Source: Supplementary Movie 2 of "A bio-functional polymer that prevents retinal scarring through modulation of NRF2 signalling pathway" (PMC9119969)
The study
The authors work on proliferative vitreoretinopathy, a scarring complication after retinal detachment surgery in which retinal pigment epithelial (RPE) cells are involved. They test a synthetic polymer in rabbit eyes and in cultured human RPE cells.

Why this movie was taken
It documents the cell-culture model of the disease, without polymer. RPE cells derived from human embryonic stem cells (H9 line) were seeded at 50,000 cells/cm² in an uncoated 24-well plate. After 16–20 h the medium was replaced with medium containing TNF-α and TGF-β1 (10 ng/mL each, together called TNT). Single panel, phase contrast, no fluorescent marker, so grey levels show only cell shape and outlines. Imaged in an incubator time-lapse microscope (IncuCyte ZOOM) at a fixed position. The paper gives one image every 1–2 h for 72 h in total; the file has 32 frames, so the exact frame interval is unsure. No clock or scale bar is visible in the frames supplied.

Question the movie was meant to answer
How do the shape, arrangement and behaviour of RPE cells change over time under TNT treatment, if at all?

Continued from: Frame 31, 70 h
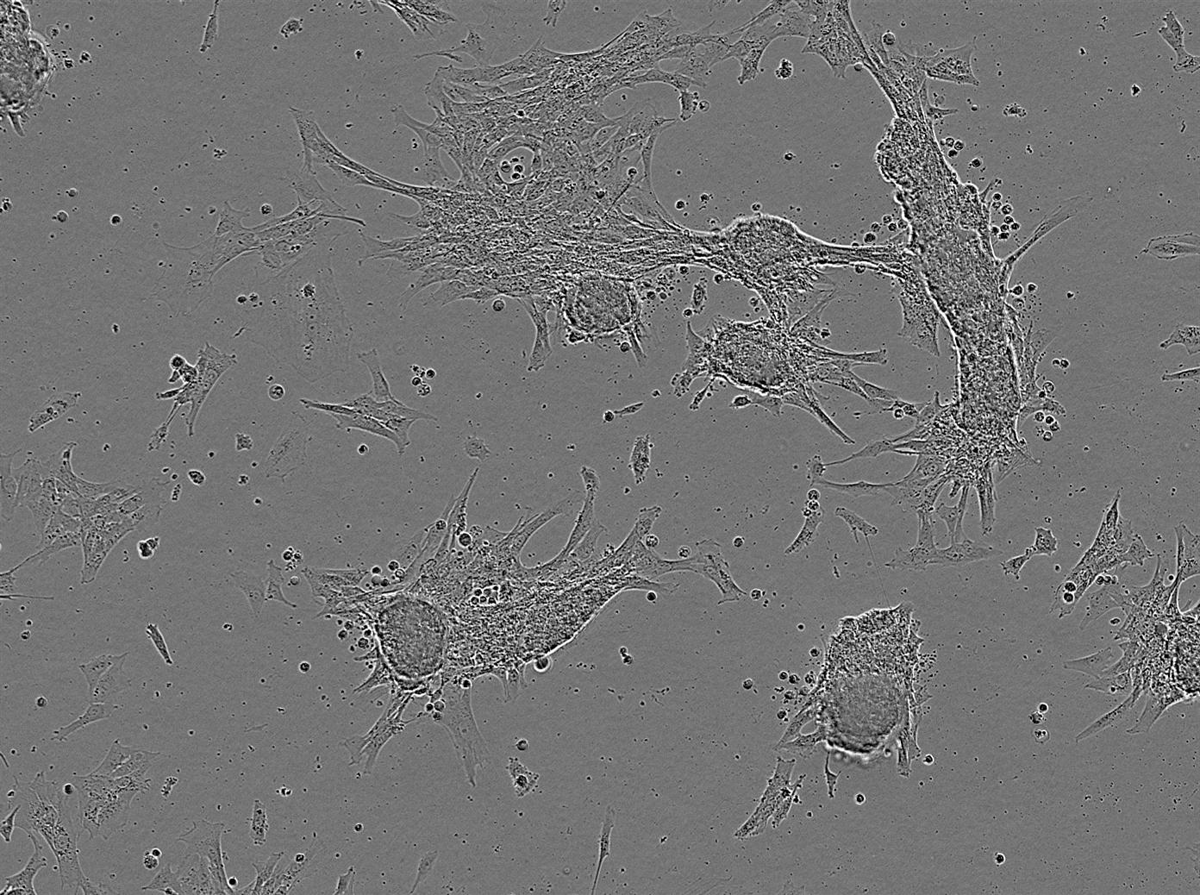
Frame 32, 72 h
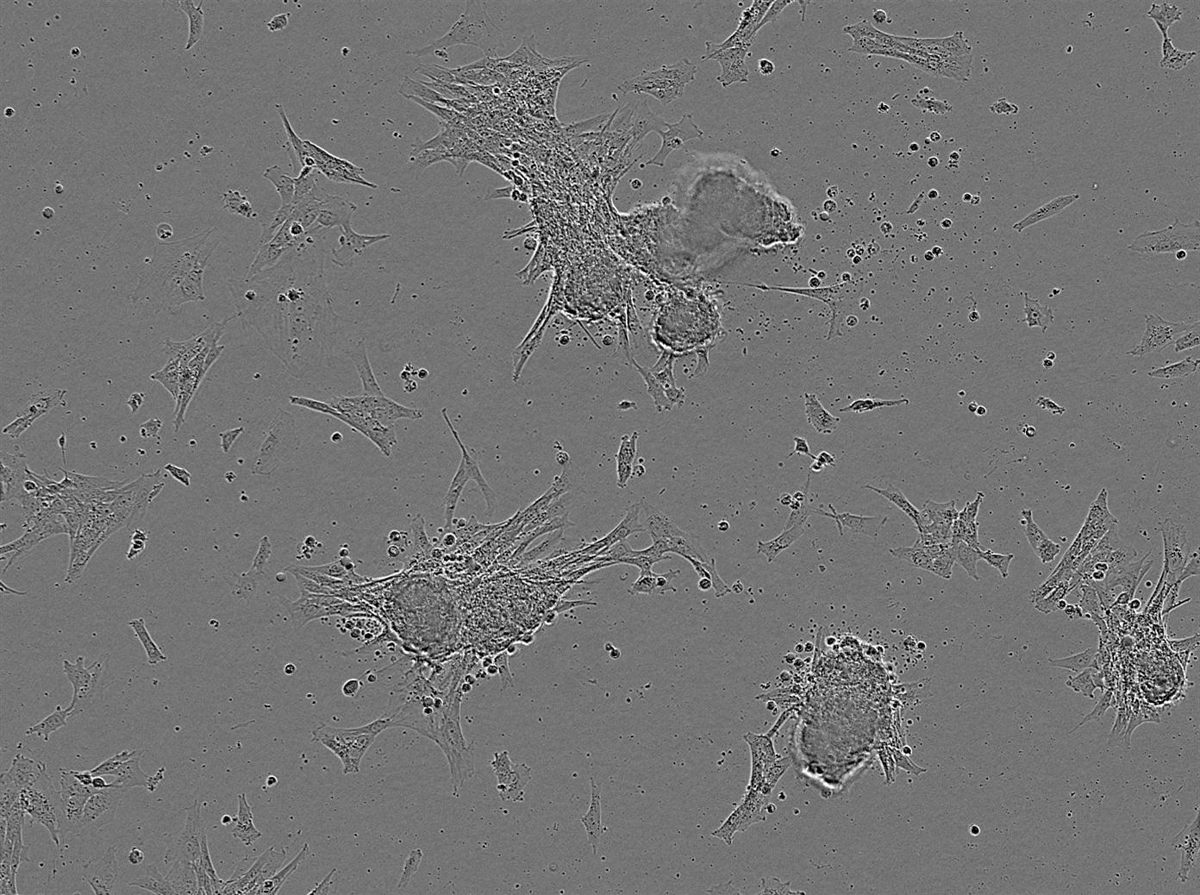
The RPE column on the right has come off the plastic within about 2 h, as its remaining anchorage failed. A large, blurred ball now sits where its taut bridge met the upper node, its loss of focus suggesting tissue lifted well clear of the plastic. The bridge probably reeled the column in, but the ball covers less area than the column did, so the mass must have piled up, partly floated away, or both. Release of stored actomyosin tension would explain this speed better than migration; in cultured adult human RPE under the same cytokines, myosin II inhibition prevented contractile masses from forming (PMC6499805).

The node beneath has rounded up and been drawn against its neighbours, and the broad upper sheet has lost its leftward strands and narrowed into a dense stalk. Round cells still mark the column's former flank, while its lower foot cells remain behind as a flat, connected group, so cell–substrate adhesion again outlasted links to the mass.

The broad flat cell is still spread. By the end about 60% of the field is cleared plastic between separate, thick aggregates and stranded cells. This supports PVR-like contraction, but attributing it to TNT requires an untreated control, and myofibroblast identity requires markers.

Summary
RPE cells normally form a quiescent, junction-bound sheet. Here they became an elongated, connected layer that pulled itself off its substrate. At 0 h most were round, alone or in small clumps. By 16 h many had spread into spindles and angular islands, some extending as connected chains, and by 28–37 h they had met in a nearly confluent layer of aligned streams rather than cobblestones, with division probably adding cells from at least 26 h. From 42–46 h they gathered into dense cords, and by 56 h into nodes joined by taut strands with concave, pinned edges.

Actomyosin tension, probably passed through retained junctions and shared matrix, then outran adhesion. Tearing began at 58–60 h and spread by 63–65 h; cleared plastic grew from about 10% of the field at 60 h to 30% at 65 h and 60% at 72 h, leaving thick, partly lifted aggregates amid stranded cells. In other work, TGF-β1 (via SMADs) and TNF-α (largely via NF-κB) promote matrix deposition, stress fibres and contractility. In adult human RPE the two together raised collagen and fibronectin expression and shifted E- to N-cadherin, and blocking myosin II or p38 prevented contractile masses (PMC6499805). This would explain the sequence, but none of these molecules was visible here.

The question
The movie answers the descriptive question clearly: RPE cells change from round to elongated (0–16 h), from scattered to an aligned, nearly confluent layer (28–46 h), and from layer to contracting nodes and separate aggregates (56–72 h). The tearing at 60–65 h and the aggregates at 72 h show the change in behaviour best.

It answers the causal question only partly. Without an untreated control, early spreading cannot be credited to TNT, nor can the later contraction be firmly attributed to it from this movie. In the paper's companion movie, cells given TNT plus the polymer also spread and elongate, closing gaps later, but form no nodes or tears, so a spindle shape alone does not lead to contraction. In adult human RPE, untreated cells re-formed a monolayer, either cytokine alone gave mesenchymal-looking cells, and only both together gave aggregates (PMC6499805), which makes TNT the likely cause here. The sequence fits partial EMT and resembles PVR membrane contraction, but phase contrast cannot establish mesenchymal or myofibroblast identity. Exact timings depend on an uncertain frame interval.

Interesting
First, the layer contracted slowly, then failed abruptly from about 58 h. Tension may have crossed an adhesion threshold, each break loading the remaining links. I am fairly confident of the pattern, less of its cause. Traction-force microscopy, laser cuts before 56 h and timed myosin or ROCK inhibition would test this.

Second, a very broad, flat cell stayed spread beside the first tear from about 39 to 72 h, while its neighbours retracted. It could be senescent, polyploid, strongly anchored or poorly coupled to others. The persistence is clear; the explanations are guesses. Staining for β-galactosidase, DNA content, paxillin, cadherins and α-SMA would separate them.

Third, a waist-joined pair at 26 h and many matched round pairs at 44 h suggest division during TNT, although TGF-β1 arrests many epithelial cells. TNF-α or altered cell state might override arrest, or some cells may not respond. Confidence in division is moderate at 2 h sampling; the reason is a guess. EdU, phospho-histone H3, nuclear SMAD2/3 and faster imaging, with and without TNT, would test this.

